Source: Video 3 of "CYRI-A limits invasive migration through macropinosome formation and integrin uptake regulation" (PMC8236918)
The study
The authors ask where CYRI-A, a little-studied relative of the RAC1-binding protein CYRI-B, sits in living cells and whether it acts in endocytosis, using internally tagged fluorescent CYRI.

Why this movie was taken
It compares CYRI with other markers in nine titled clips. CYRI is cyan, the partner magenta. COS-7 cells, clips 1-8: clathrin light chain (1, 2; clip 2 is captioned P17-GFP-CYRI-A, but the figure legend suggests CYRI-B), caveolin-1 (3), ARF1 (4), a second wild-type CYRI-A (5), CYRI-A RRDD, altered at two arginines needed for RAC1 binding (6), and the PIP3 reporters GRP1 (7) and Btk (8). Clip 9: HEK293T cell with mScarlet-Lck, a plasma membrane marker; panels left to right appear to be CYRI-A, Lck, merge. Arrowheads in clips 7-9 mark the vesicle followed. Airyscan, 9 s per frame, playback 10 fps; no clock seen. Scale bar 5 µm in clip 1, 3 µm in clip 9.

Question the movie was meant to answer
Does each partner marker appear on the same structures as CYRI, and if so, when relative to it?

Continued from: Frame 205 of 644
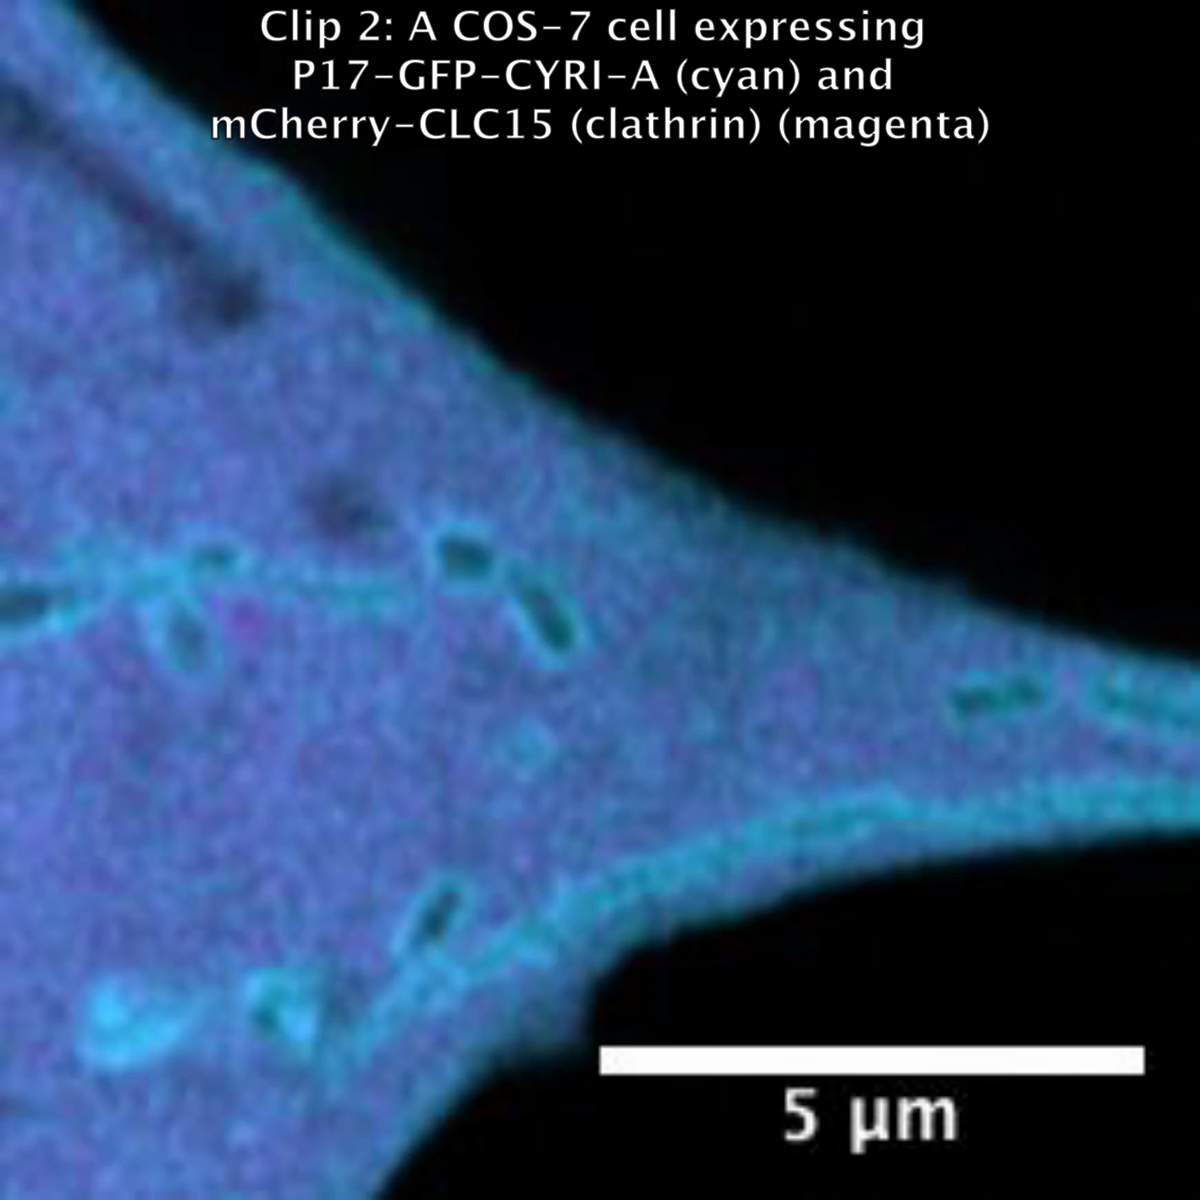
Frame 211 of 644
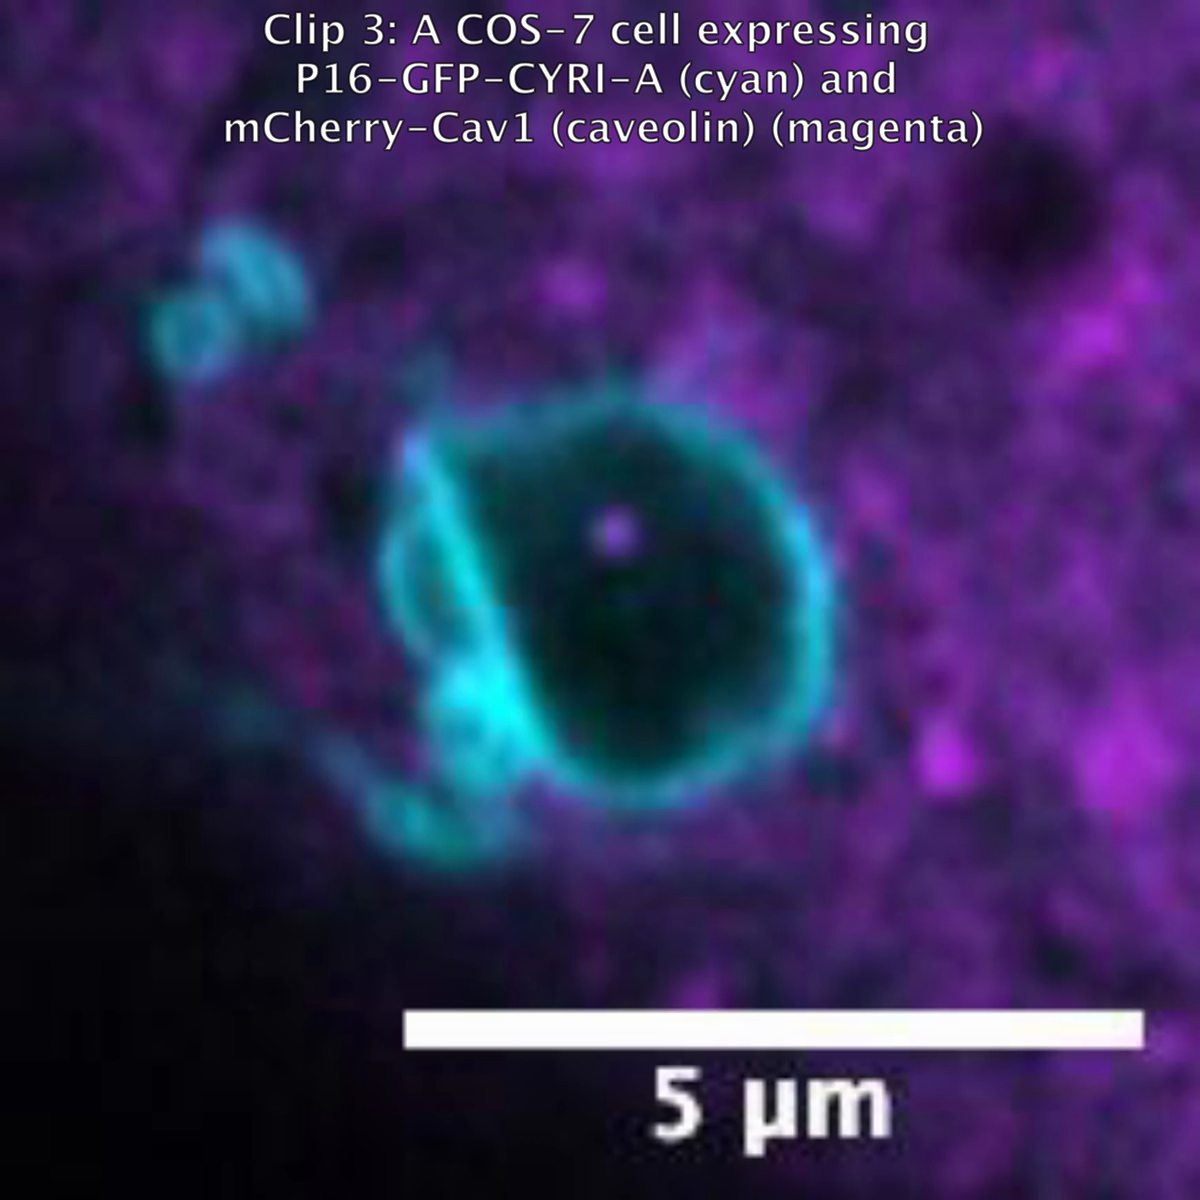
In this third COS-7 cell, CYRI-A marks a cluster of compartments near the cell margin, dominated by a vesicle about 2.8 µm across that is probably a macropinosome. A smaller CYRI-A-lined compartment presses against its flattened side. Their straight shared wall is especially bright, as expected if two CYRI-A-coated membranes lie against each other. They may be docked before fusion, or one large vesicle may be folded; a single view cannot tell. Two rings about 0.6 µm wide and a short vesicle or tubule nearby also carry CYRI-A, while a void deeper in the cell has no rim, so the label is again selective.

The clip now tests caveolin-1, which sits mostly in cytoplasmic spots and a hazy pool and does not form a matching rim. A few points on the large rim may overlap, and one small caveolin spot appears within the lumen's outline, perhaps on a vesicle above or below it. Later frames must show whether caveolin arrives at another stage.

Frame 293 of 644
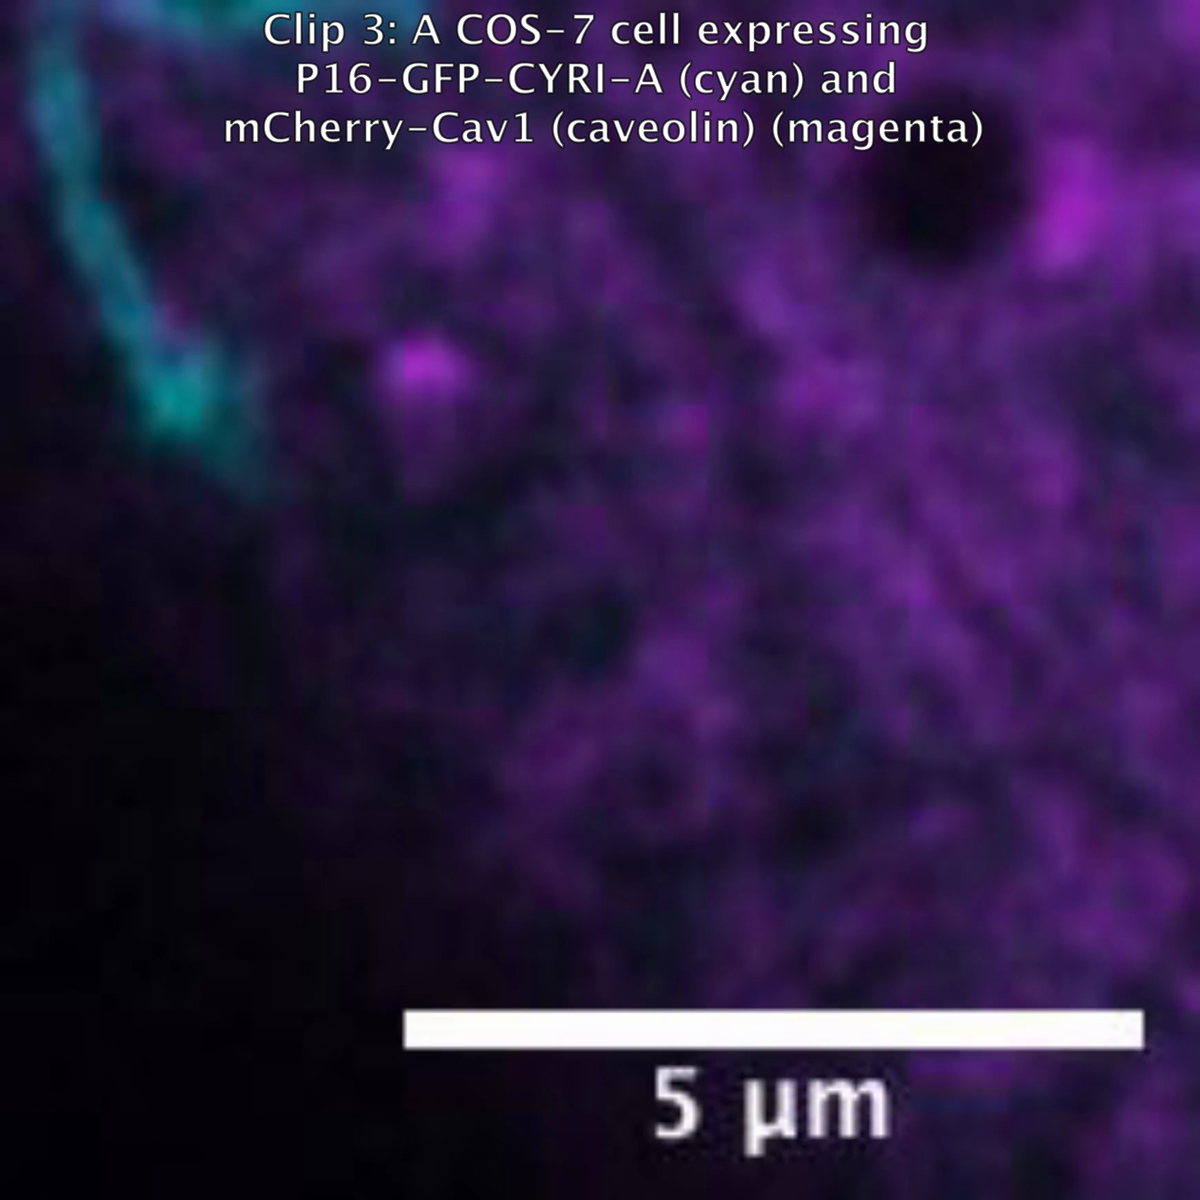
This large vesicle stays in one piece and keeps CYRI-A for at least ten minutes while it travels along the cell margin and exchanges shape with tubules. Within about two minutes its round outline is drawn into a teardrop, with CYRI-A-lined tubules converging on its leading tip by four minutes, as if pulled by motors or cytoskeletal tension. The small compartment against its side shrinks from view, so fusion or movement out of focus are both possible. Later, short projections appear at its trailing end. After drifting about 4 µm it leaves the field; only an arc and a tubule about 3 µm long remain. Its rim dims modestly, but its disappearance is not CYRI-A release, so the transient residence I described in clip 1 is not general.

Caveolin-1 never forms a matching rim or marks the tubules. The single spot travels with the vesicle for over eight minutes, so it is probably attached to or inside it, rather than on an unrelated vesicle as I suggested.

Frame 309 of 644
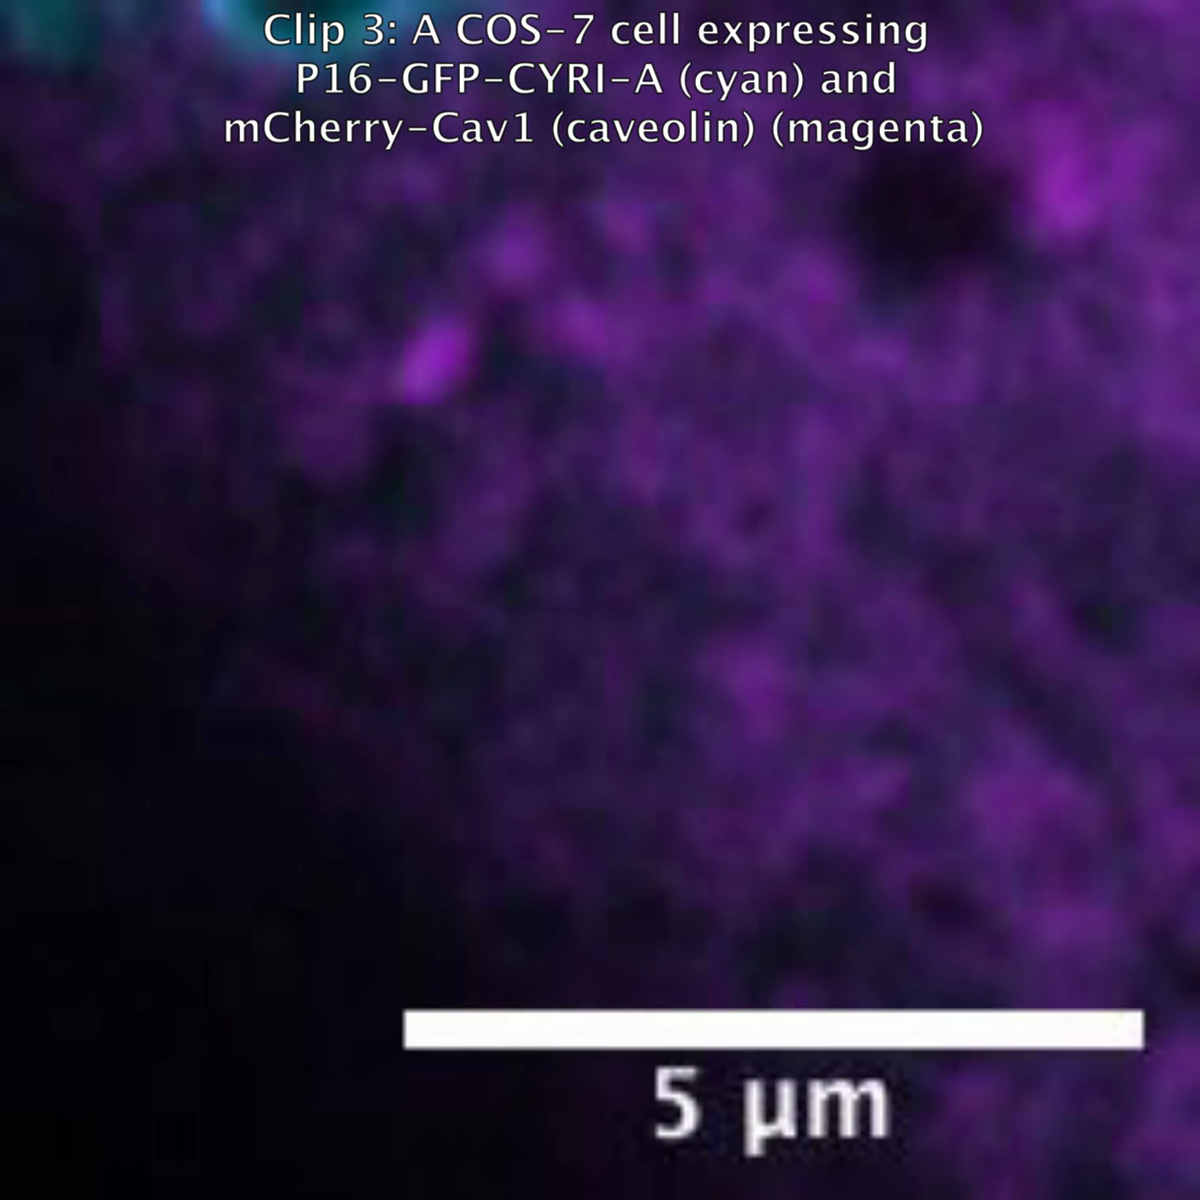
The CYRI-A-lined tubule withdraws along the cell margin toward the vesicle that left the field. Its free end recedes by about 2.5–3 µm over roughly 100 s, and the remaining length stays clearly labelled for at least the first 70 s. This looks like shortening or being pulled along more than CYRI-A releasing evenly along its length. The large void deeper in the cell barely moves, so drift of the whole cell does not explain it. The tubule was probably reeled in by the travelling vesicle or drawn along the cytoskeleton, though tilting out of focus could add to the effect. An arc of CYRI-A still shows at the field edge, supporting the view that the vesicle moved away with its label.

Caveolin-1 does not accumulate on the withdrawing tubule. Its spots come and go in the cytoplasm, one beside a tiny void, and a brighter patch stays next to the large void, all without a clear CYRI-A rim. Within this view, caveolae and the CYRI-A compartments remain separate.

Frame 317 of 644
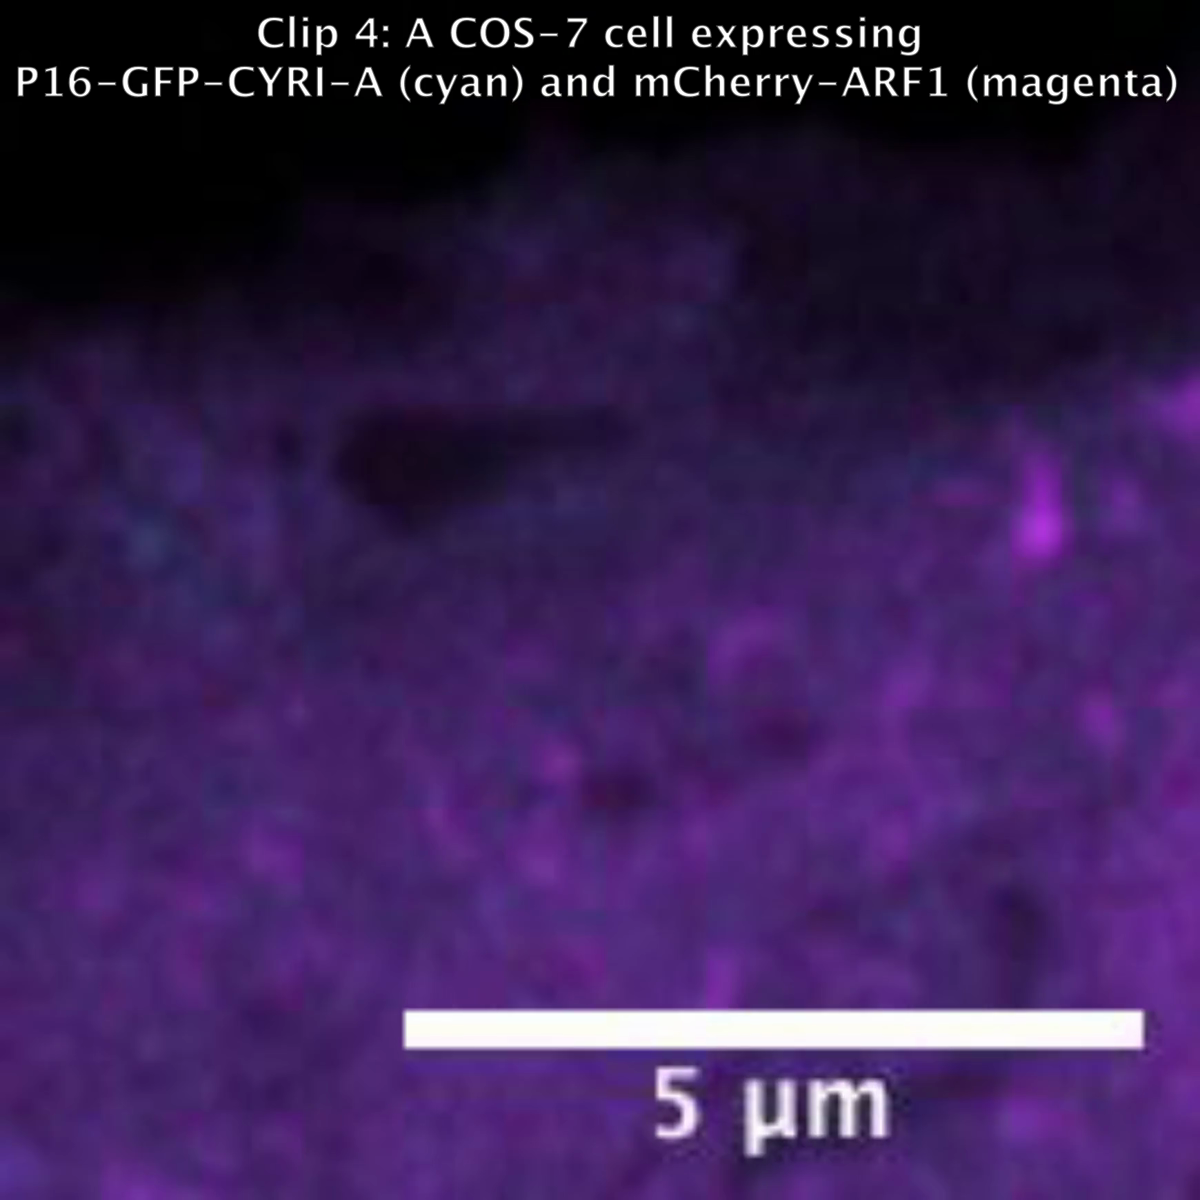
In this fourth COS-7 cell, CYRI-A is still mostly in a diffuse pool, with no bright rim or tubule, so the clip may open before a round of recruitment. A teardrop-shaped void about 2 µm long, with a tapered tail, lies just inside the cell margin beneath a thin, dim sheet of cytoplasm. It could be a fluid-filled gap under a folding ruffle, an early macropinosome, or a vacuole that has already lost CYRI-A. Only faint CYRI-A patches lie near it, and none forms a rim.

The clip now tests ARF1, a GTPase known from other work for building coats at the Golgi and for supporting a clathrin-independent fluid uptake route. ARF1 occupies a hazy pool, small spots and short curved profiles deeper in the cell, plus one elongated body about 0.7 µm long. These are probably endosomal or Golgi-derived membranes. None carries distinct CYRI-A, but with so little CYRI-A on membranes, this view cannot yet test overlap.

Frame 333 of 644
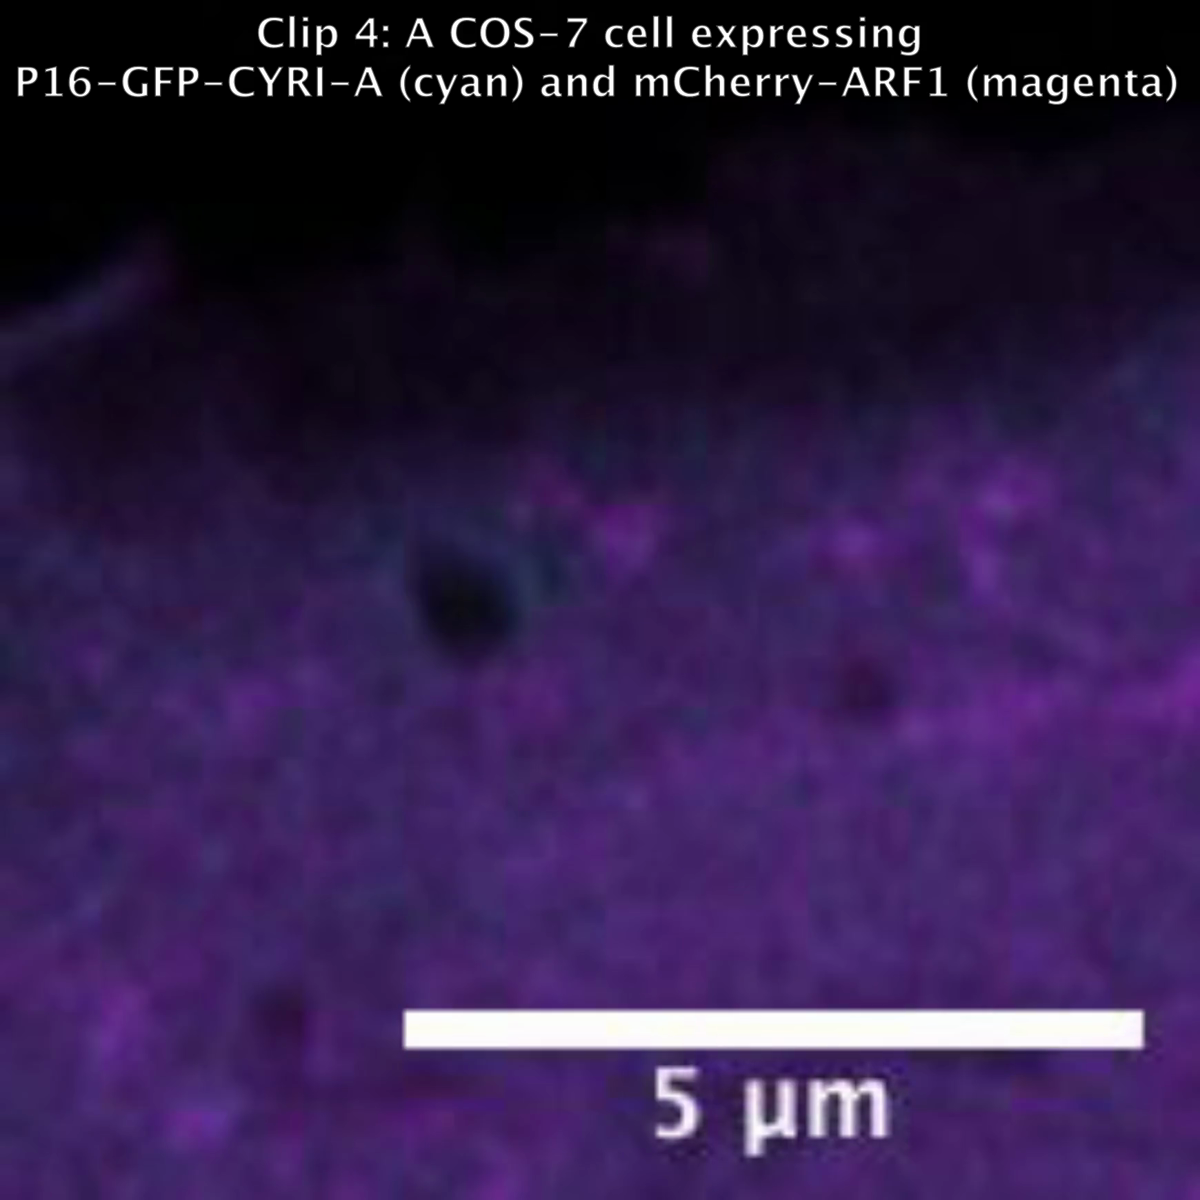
CYRI-A completes a full cycle on one compartment, probably a young macropinosome. The teardrop void came first, without a rim. Within about 27 s CYRI-A coats a matching body and tail, about 3.3 µm together. This corrects my suggestion that the void might already have lost CYRI-A: it had yet to gain it. The outline already looked closed in this plane, so recruitment probably follows or accompanies sealing, perhaps via active RAC1 on the membrane.

The coat stays strong past 70 s while the tail shortens and its tip swells. By about 100 s the rim dims and the tail is a faint patch, either retracted or pinched off. By about 144 s a probably continuous void, now about 0.7 µm wide, remains without a clear rim. Because it is still in view, CYRI-A release explains the loss better than focus drift, supporting clip 1.

ARF1 forms no rim at any stage; small ARF1 spots only touch or lie near the vesicle.

